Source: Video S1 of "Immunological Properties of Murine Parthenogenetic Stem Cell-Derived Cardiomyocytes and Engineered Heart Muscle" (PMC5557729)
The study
The authors make cardiomyocytes from mouse parthenogenetic stem cells (derived from activated, unfertilized B6D2F1 oocytes; line 30B3, with a cardiomyocyte-specific neomycin-resistance gene for G418 selection). They build engineered heart muscle (EHM) from them and study the immunological properties of the cells and tissue.

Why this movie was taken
It is part of the basic functional description of the EHM, here on culture day 12. EHMs are cast in ring-shaped molds (inner/outer diameter 4/10.6 mm) from about 70% stem cell-derived cardiomyocytes and 30% inactivated mouse embryonic fibroblasts in type I collagen; the protocol moves them to static stretchers on day 3. The view is a single colour panel of one ring-shaped tissue, without fluorescent markers. No drug, cytokine or electrical stimulation is stated for this movie. No clock or scale bar is visible in the two frames checked; frame interval and magnification are not given. The ring lies differently in the first and last frames, and the reason is not stated.

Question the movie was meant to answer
Does the tissue show any activity of its own in culture, and if so, where in the ring and with what timing?

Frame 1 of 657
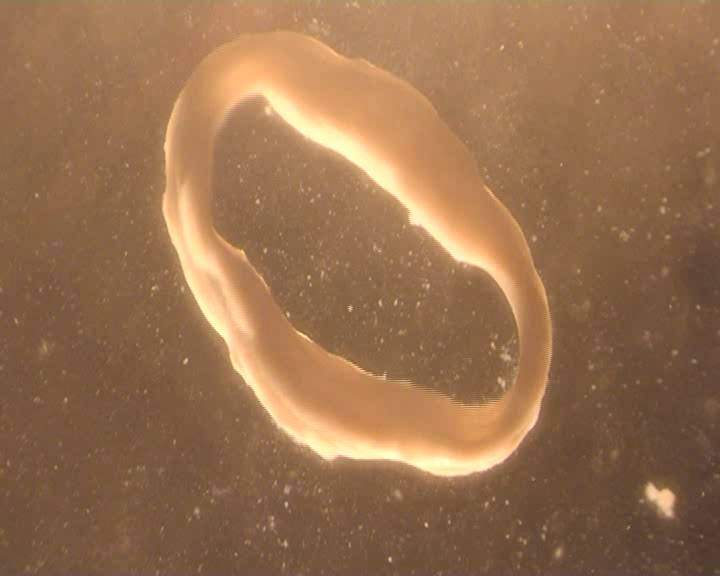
This ring is a small piece of engineered heart muscle: cardiomyocytes derived from parthenogenetic stem cells (about 70% of the cast cells) and inactivated fibroblasts in type I collagen. In such tissues, the cells compact the gel and cardiomyocytes join mechanically and electrically. Immature pacemaker-like cells can depolarise on their own; the action potential spreads through gap junctions, calcium enters and releases more calcium from the sarcoplasmic reticulum, and sarcomeres shorten until calcium is pumped away. With no stimulus stated, any rhythmic shortening here would have to arise within the tissue, and its spread around the ring would show how well the cells are coupled.

At day 12 the cells and matrix have consolidated into one continuous, opaque band that holds an open, elongated loop, probably reflecting gel compaction and the earlier stretching. The band is uneven, with broad arms and a slimmer bend, so cell mass or compaction probably varies around it. The inner edge of the lower arm and adjoining bend is split into alternating video lines while much of the opposite arm is smooth, suggesting that this segment is moving already. One frame cannot distinguish a beat from passive drift, nor reveal rhythm or origin.

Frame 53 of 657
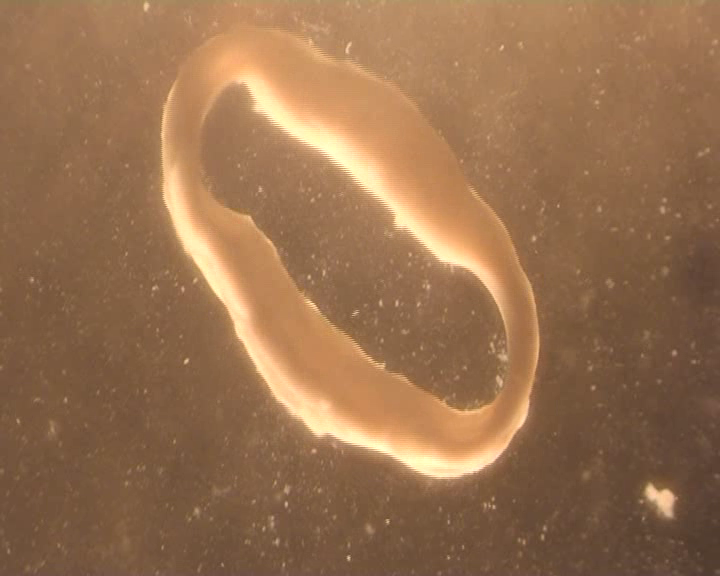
The ring beats on its own from the first frames, about once every eight frames, but its beats alternate in strength. Around frames 13, 29 and 45 the lower arm is drawn firmly toward the opposite arm and the opening loses about a fifth of its area. Around frames 3, 19 and 35 the lower arm moves less than half as far and stays bowed, while the opposite arm still makes about half its usual stroke. The clump outside the ring stays put, so the tissue is shortening, not drifting passively.

The lower arm beside the slim bend draws inward first, and does so every eight frames in strong and weak beats alike. A regular source therefore probably fires there, and the rest of the lower arm follows fully only every second time. Its cells may still be refractory when excitation arrives (2:1 conduction block), or their calcium release may alternate in size. The current frame breaks the pattern: a strong contraction falls where a weak one was due, though it peaks later in its cycle than the strong beats before it. The lower arm seems to roll as it shortens, since its folds turn out of view, probably because muscle strands are unevenly distributed.

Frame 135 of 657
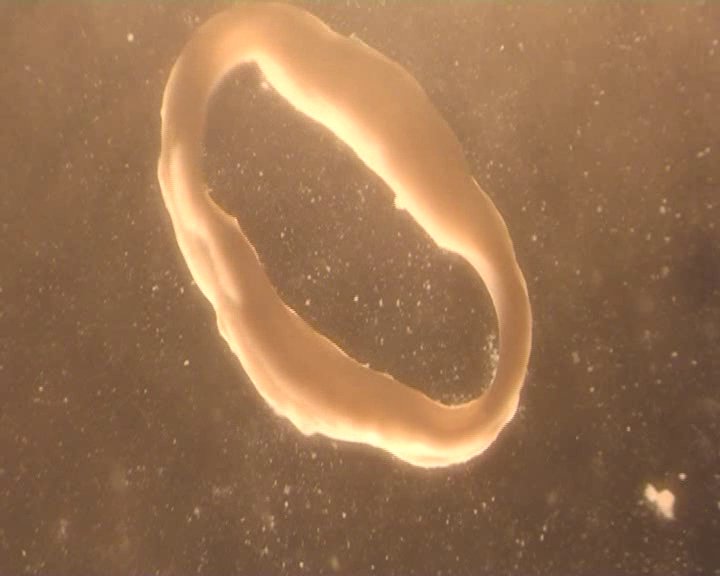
The source beside the slim bend keeps its eight-frame rhythm, but the lower arm's response lags and then drops out. After a weak beat near frame 59, strong beats follow near 68, 77, 85, 93, 101 and 109. Across them the lower arm's stroke falls progressively later in the cycle, by about one frame in all. Near 115 the lower arm barely joins and stays bowed, while the tissue beside the bend and the opposite arm still shorten. The next beat, near 123, is prompt and strong, and so is the one near 131. A growing delay, a dropped response and recovery resemble Wenckebach-type block, so conduction into the lower arm probably fails intermittently. In simulated heart tissue, waves arriving before a patch has recovered are likewise blocked, every second one in the simplest case (PMC4935945). The source is not reset when the lower arm drops out, which argues against excitation circling the whole ring, though nothing here reports voltage or calcium.

The ring now sits relaxed, with the lower arm bowed and its folds back. It has shifted away from the stationary clump, a net displacement on top of beating. Perhaps uneven contractions push this seemingly unanchored tissue along, but fluid drift could contribute.

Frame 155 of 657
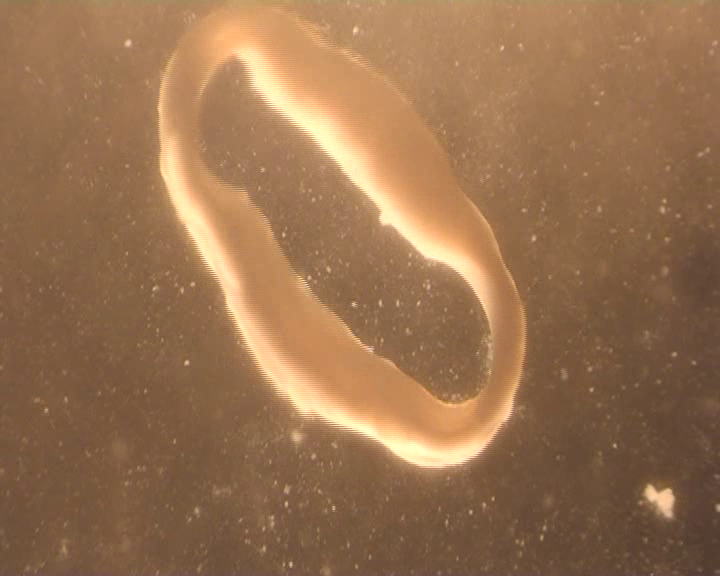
The tissue fires regularly here: after resting it contracts strongly three times, peaking near frames 139, 147 and 155, and reopens between them. The even eight-frame spacing matches the earlier rhythm of the source beside the slim bend, which suggests a steady pacemaker-like focus, although without a frame interval there is no rate in time. The lower arm now answers every beat, so the block into it is no longer evident. Each reopening restores the bowed lower arm and its folds, so calcium is probably cleared and sarcomeres release before the next action potential, with no sign of beats fusing.

The current frame catches another contraction: both arms converge, the lower arm straightens, its folds smooth out, and the slimmer bend shifts little. The main stroke moves both arms almost together, after the smaller movement beside the bend. Fast spread along the arms would do this, but one arm pulling the other would look similar. The relaxed ring returns to nearly the same place after these beats, so the earlier displacement does not build up steadily with every contraction.

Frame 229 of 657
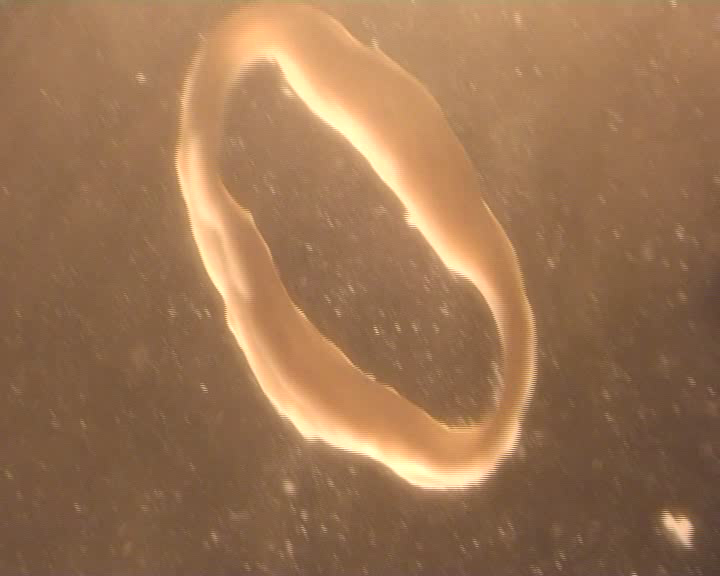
The ring goes on contracting and relaxing with no stimulus stated, so the pacemaker-like activity persists. Nine beats peak between about frames 163 and 225, at an even spacing just under eight frames, and all are full strokes of both arms. The lower arm is therefore still following every beat. Between beats its bow and folds return to nearly the same shape, so calcium is probably still cleared and the sarcomeres released, with no sign of sustained contracture. Before the main strokes, movement appears first in the lower arm beside the slim bend, then in the opposite arm beside it, about a frame later. That order again suggests a leading segment at this end of the ring.

The latest displacement is not the tissue's own: the ring, the outside clump and the surrounding specks all shift together, and the specks streak, so the dish or camera has probably been moved. The earlier shift was relative to the clump and remains unexplained. The beating itself remains a change in the ring's shape.

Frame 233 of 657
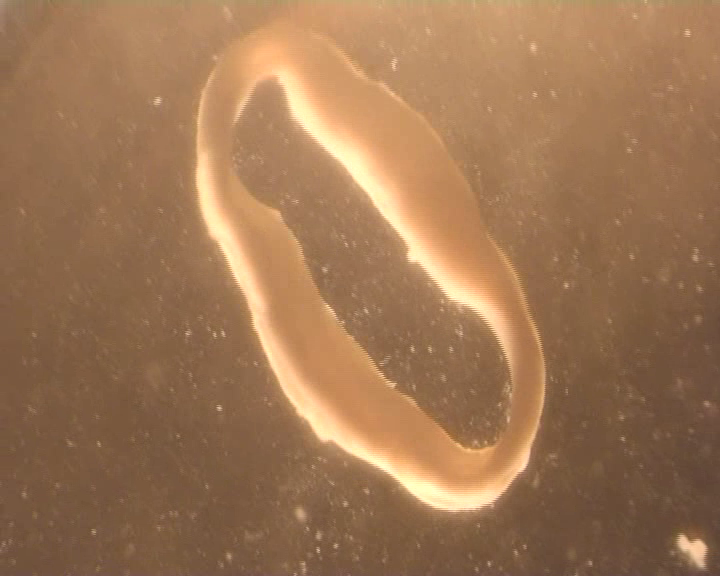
The tissue begins another spontaneous contraction. At frame 231 the ring is still wide open, with its lower arm bowed and folded, but the tissue on both sides of the slim bend is already moving. One frame later both arms have drawn inward, and by the current frame the folds are gone and the opening has lost about a quarter of its area. Most of the shortening therefore fits within one to one and a half frame steps, followed by a brief hold close to peak. This is expected when calcium rises fast and cross-bridges keep cycling until calcium is cleared.

The field shift is still under way as the ring rests and has nearly stopped once it contracts, so I judge the motion against the outside clump: both arms move toward each other relative to it. In the main stroke neither arm clearly leads, but the movement beside the bend precedes it, as in earlier beats. The disturbance might have triggered this beat through stretch-sensitive channels, but it falls on the established eight-frame rhythm, so spontaneous firing suffices.

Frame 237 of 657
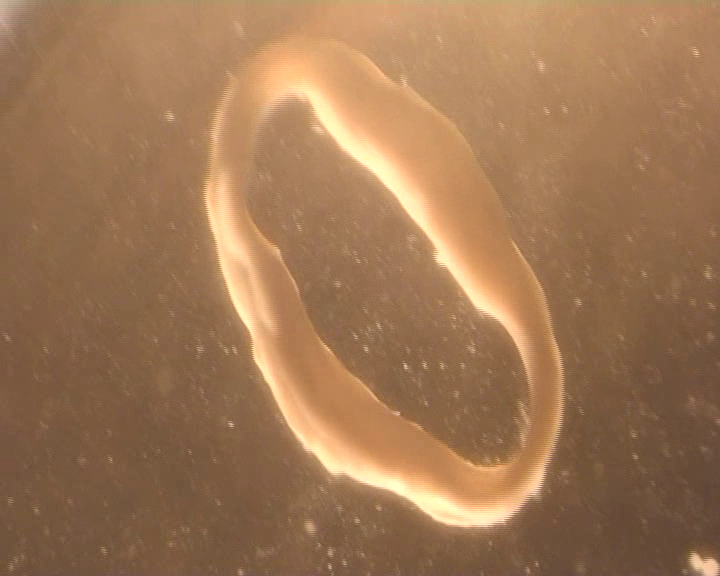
The tissue completes this beat by relaxing. At frame 233 it is still drawn in; by frame 235 both arms have already moved most of the way apart and folds are back in the lower arm. By frame 236 the opening is wide again, and it changes little after that. Release therefore takes about two to three frames, against roughly one for most of the shortening. Slower relaxation is typical of heart muscle, probably because SERCA and the sodium-calcium exchanger need time to clear calcium before cross-bridges detach and the stretched matrix recoils.

The whole beat, from onset to reopening, lasts about four to five frames, which fits inside the spacing of about eight frames seen earlier and leaves a short rest. The dish or camera shifts again late in the relaxation, but both arms also move outward relative to the clump, so the reopening is real. No new contraction follows that shift yet, though the cells could still be refractory, so mechanical triggering remains untested.

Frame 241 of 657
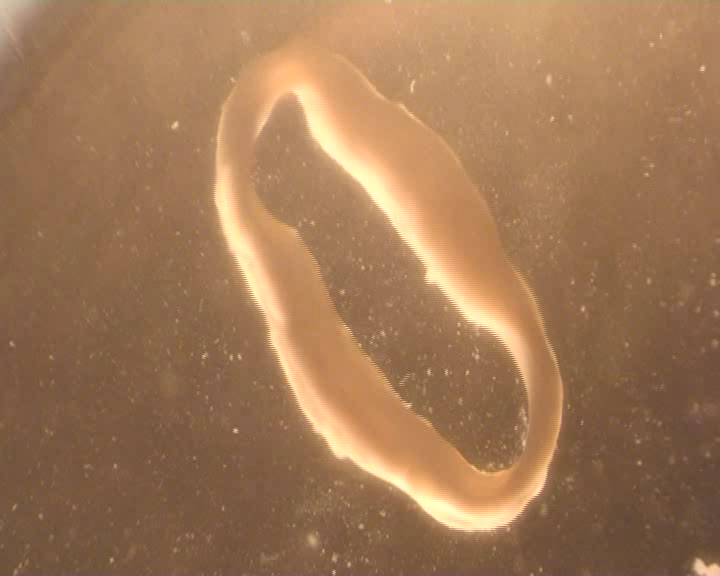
The ring fires again on its own. The tissue is still relaxed at frame 237, the lower arm is moving inward by frame 239, both arms have clearly converged one frame later, and by now the folds in the lower arm are almost smoothed out. The last contraction was in this same phase at frame 233, so the interval is about eight frames, the spacing the ring kept before the disturbance. The field shift during the relaxation neither clearly advanced nor delayed this beat, which favours an internal pacemaker over mechanical triggering.

At frame 239 the lower arm's main part and the tissue on both sides of the slim bend are already moving, while the bulk of the opposite arm moves less. This fits the earlier order, with the bend end of the ring leading. A looser lower arm may simply move more readily, but the same order in many beats makes passive slack a weaker explanation. Mechanical onset still locates electrical origin only indirectly.

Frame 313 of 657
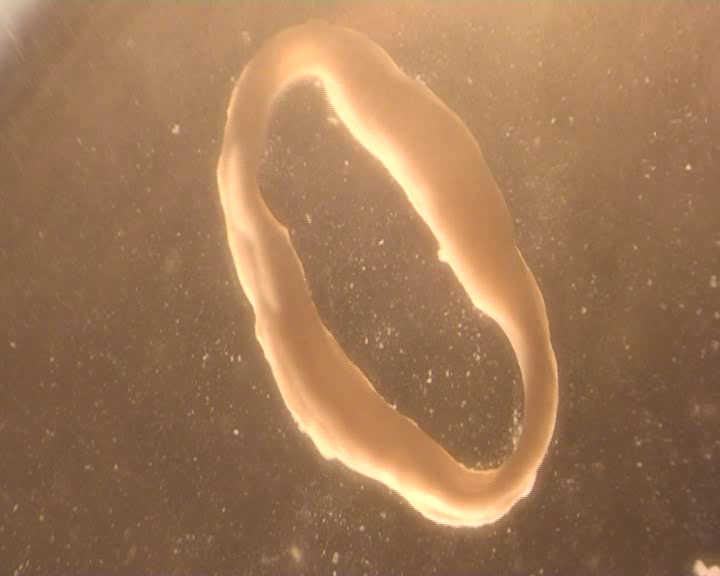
The ring keeps beating spontaneously, with no contracture. Nine more full beats, from about frame 249 to 310, keep an even spacing of a little under eight frames, and the ring now sits relaxed with its folds restored. The fast motion near 265 is a release and that near 301 a contraction; in both, the two arms move about equally. Just before the stroke at 301, at 299, movement is confined to the lower arm beside the slim bend. So the arms shorten nearly together, but only after this segment has moved. Fast spread from a focus near the bend fits that well, though mechanical pulling could still help to synchronise the arms.

Across successive relaxed states the ring also creeps, its broad upper end moving away from the clump while the clump and most specks hold still. Displacement can therefore accumulate over several beats. Uneven contractions probably nudge the seemingly unanchored tissue along, and a few specks within the opening are smeared by motion, perhaps because beating stirs the medium. Background fluid drift remains possible.

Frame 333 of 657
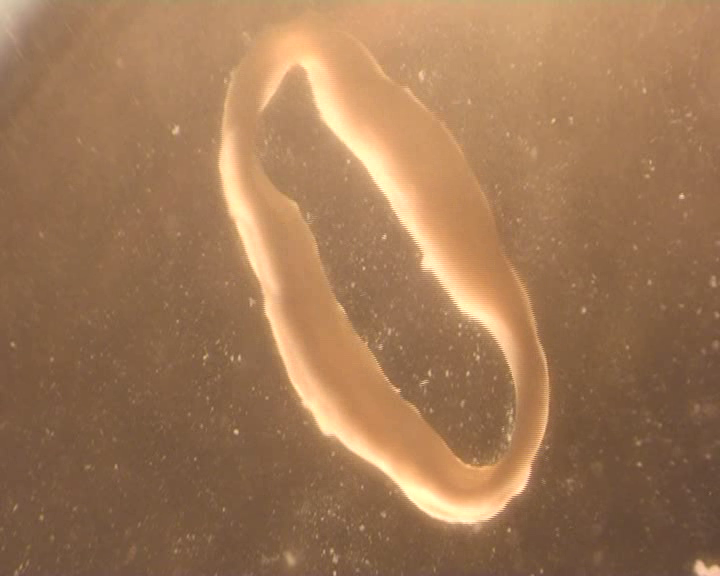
The ring contracts spontaneously three times here, and its order of movement becomes clearer. It is in a fast inward stroke at frame 316 and has relaxed by 320-321. It begins again at 323, passes its peak near 325 and is reopening at 326. By 330 movement is returning, and it is now firmly contracted. The three peaks are about seven and three-quarter frames apart, so the pacemaker-like source is probably stable.

The first movement seen near frame 323 is in the opposite arm beside the slim bend, whereas near 329 it is in the lower arm beside the bend. These are two moments of one sequence: 329 falls earlier in its cycle, and the opposite side joins by 331. Excitation probably starts near the lower side of the bend, rounds it within about a frame, and then reaches both arms, although mechanical pulling cannot be excluded. In the current contraction both arms converge and the broad end's inner curve sharpens to a point, as if this passive-looking bend is hinging while the arms shorten. The relaxed ring barely creeps over these beats, so displacement per contraction is inconsistent.

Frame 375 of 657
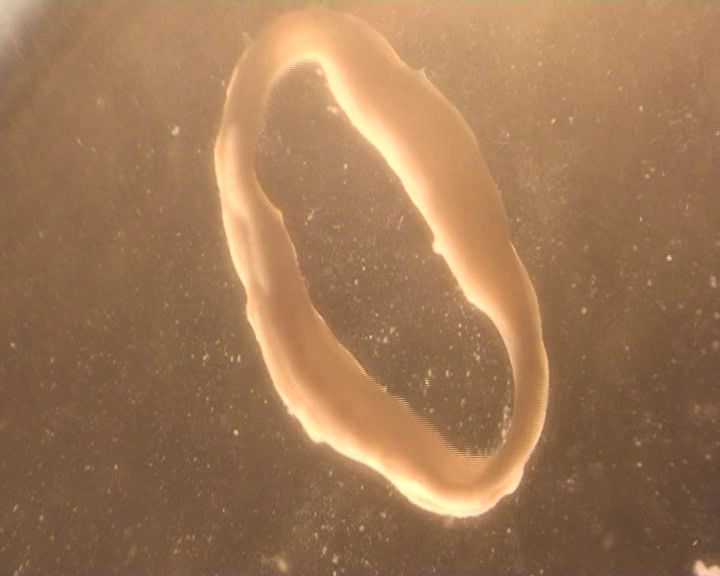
The ring keeps beating, about every seven and a half frames. Seen at close to its own period, fast beating can look like one slow release: the tissue is contracted at frames 333 and 340, in a fast stroke at 347 and open at 354. The stroke at 347 is inward, and full beats peak near 341, 348, 356, 363 and 371, so there is no prolonged contracture or impaired calcium clearance. The rhythm is even, with the interval a little shorter than at the start of the movie.

At 368 the next beat is beginning while the ring is still nearly open. Now most of the ring is still, and movement is confined mainly to the lower arm beside the slim bend, as in frame 1. The ring has already been at rest, so this is the start of a new beat rather than late recoil of a looser segment. The repeated lead of this segment is the best evidence so far that the pacemaker-like focus lies at this end of the ring. Where the first action potential arises remains a guess.

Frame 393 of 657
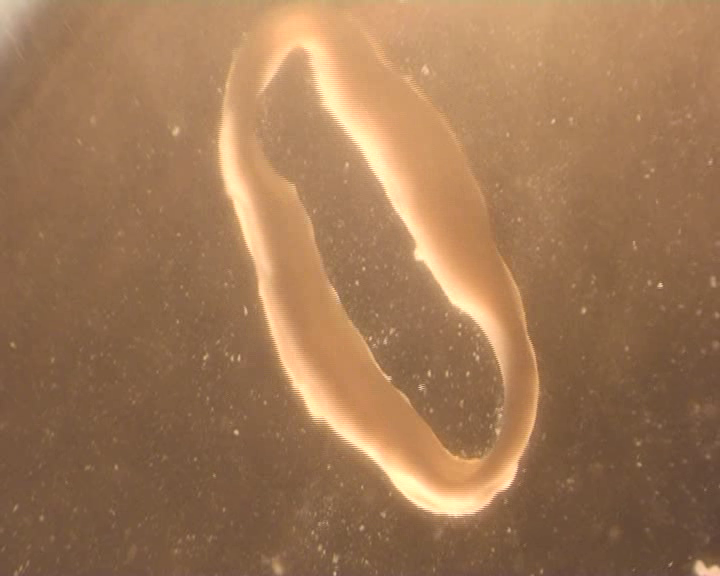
The ring fires three times here, still without stated stimulation, and relaxes between beats. The movement beside the slim bend at 375 is followed by a fast inward stroke at 377-378, so that segment again led the arms by about two frames. The ring is relaxed at 381, drawn in and still shortening at 384, reopening at 387 and at rest at 390. It is now contracted again, with the folds smoothed.

The peaks lie near 378, 386 and 393, about seven and a half frames apart. The pacemaker-like source is therefore neither slowing nor noticeably irregular; if anything, its interval is slightly shorter than the eight frames at the start. A small rise in rate would follow if diastolic depolarisation became steeper, for example as the medium warms, but nothing here reports the cause. In the later strokes both arms move almost together, as expected once excitation has passed the bend, although pulling between the arms would look similar.

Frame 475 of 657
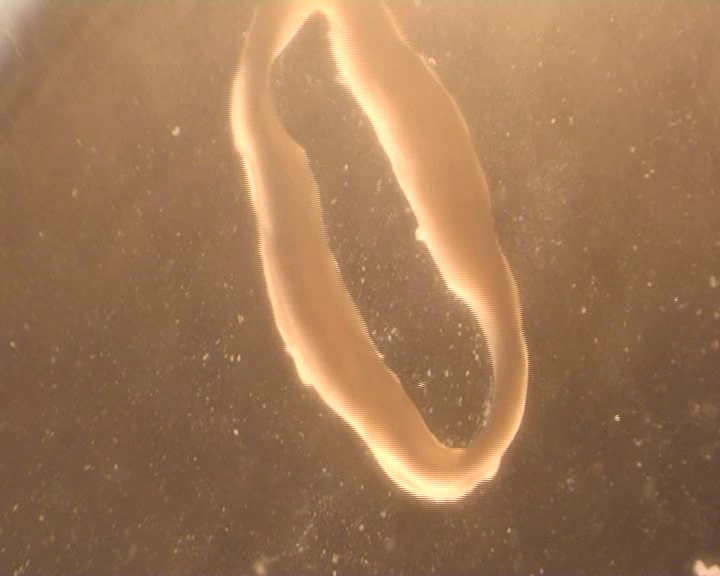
The ring is still paced from within, relaxing and contracting again without stated stimulation. Eleven beats lead from the contraction at 393 to the one now in view, at an even interval of about seven and a half frames and with no pause. The stroke at 407 is a contraction and that near 461 a release, with the relaxed ring and its folds restored between beats. Every beat is a full stroke of both arms, so no dropped response in the lower arm is seen here.

The contracted ring returns to nearly the same narrow shape, so recruitment is probably unchanged, but it has turned slightly and its broad end has moved farther from the clump. The clump and most specks hold still, so this is not a dish shift. Uneven contractions on an unanchored tissue probably turn it, although local flow could help.

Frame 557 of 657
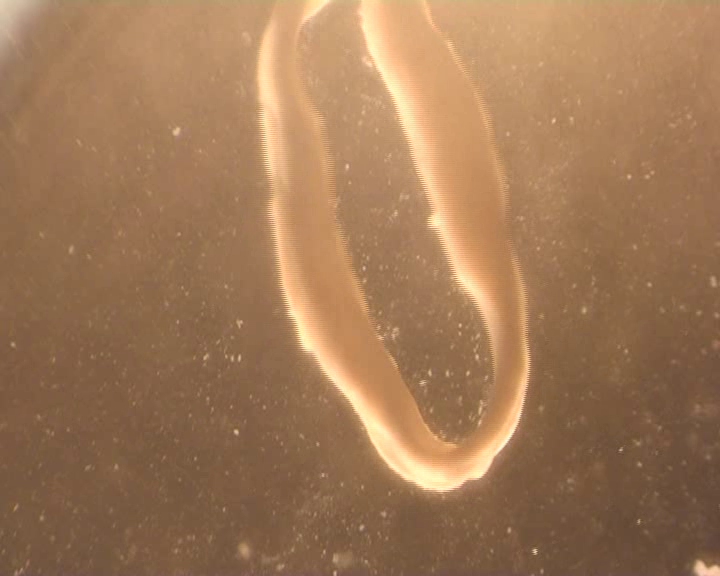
The ring is still pacing itself, with eleven more full beats about seven and a half frames apart. Widely spaced views make this look like one abrupt stroke followed by a slow drawing-in: both arms move fast at 489, rest near 516, move slightly at 530 and appear progressively more drawn in at 543 and 557. These are phases of different beats. The stroke at 489 is a contraction, while 530, 543 and 557 catch successively earlier stages of release. Rapid shortening and slower relaxation again fit a fast calcium rise and slower clearance, and the rhythm stays even.

Both arms move together in these strokes, which fall after the bend-end movement that opens each cycle in earlier beats, so they add nothing about the origin. The ring has turned further and its broad end is leaving view, while the clump and most specks hold still; beating probably nudges this seemingly unanchored tissue along.

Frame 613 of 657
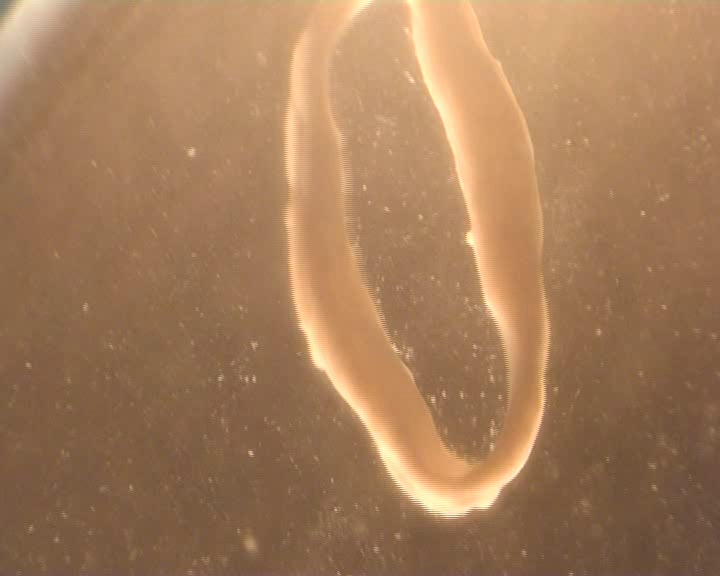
The ring keeps contracting without stated stimulation, and its rhythm is slightly faster than before. Seven beats peak between about frames 563 and 608, roughly seven and a third frames apart. From 557 through 594 sparse moments repeatedly catch both arms moving while partly to well drawn in, but the ring reopens fully in every cycle between them. Relaxation is therefore intact, and this is neither contracture nor a slower pacemaker.

Now a new contraction has just begun. The specks streak and the clump has left view, so the dish or camera is shifting. Allowing for that shift, the lower arm and the tissue beside the slim bend still move inward more than the bulk of the opposite arm, in keeping with the earlier lead of the bend end. A field shift during onset makes this single example weaker evidence than the beats seen in a still field.

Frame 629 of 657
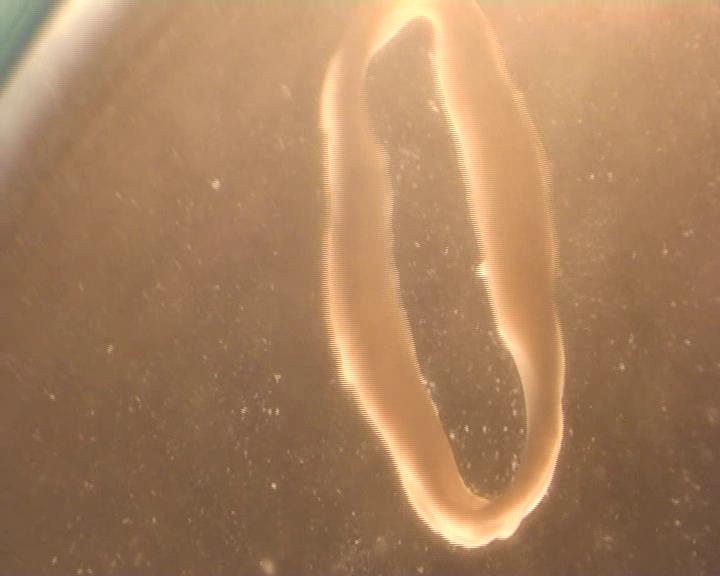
The tissue keeps firing on its own and still relaxes between beats. The contraction starting at 613 is complete by 615, the ring is wide open again by 617-619, and another inward stroke at 621 peaks near 622. It is open once more by 624-625, and now both arms have converged again in a third contraction. The peaks near 615, 622 and 629 are about seven frames apart, slightly shorter than the original interval of eight. The pacemaker-like source has therefore quickened a little rather than slowed, while calcium is still cleared fast enough for the ring to reopen each time.

The dish or camera shifts during part of this interval, which brings the broad end back into view. Measured against the specks, both arms move toward each other in each beat, so the narrowing is true shortening. At 621, as at 613, the lower arm moves before most of the opposite arm, which fits a source at the lower side of the slim bend, though a looser segment could exaggerate the difference.

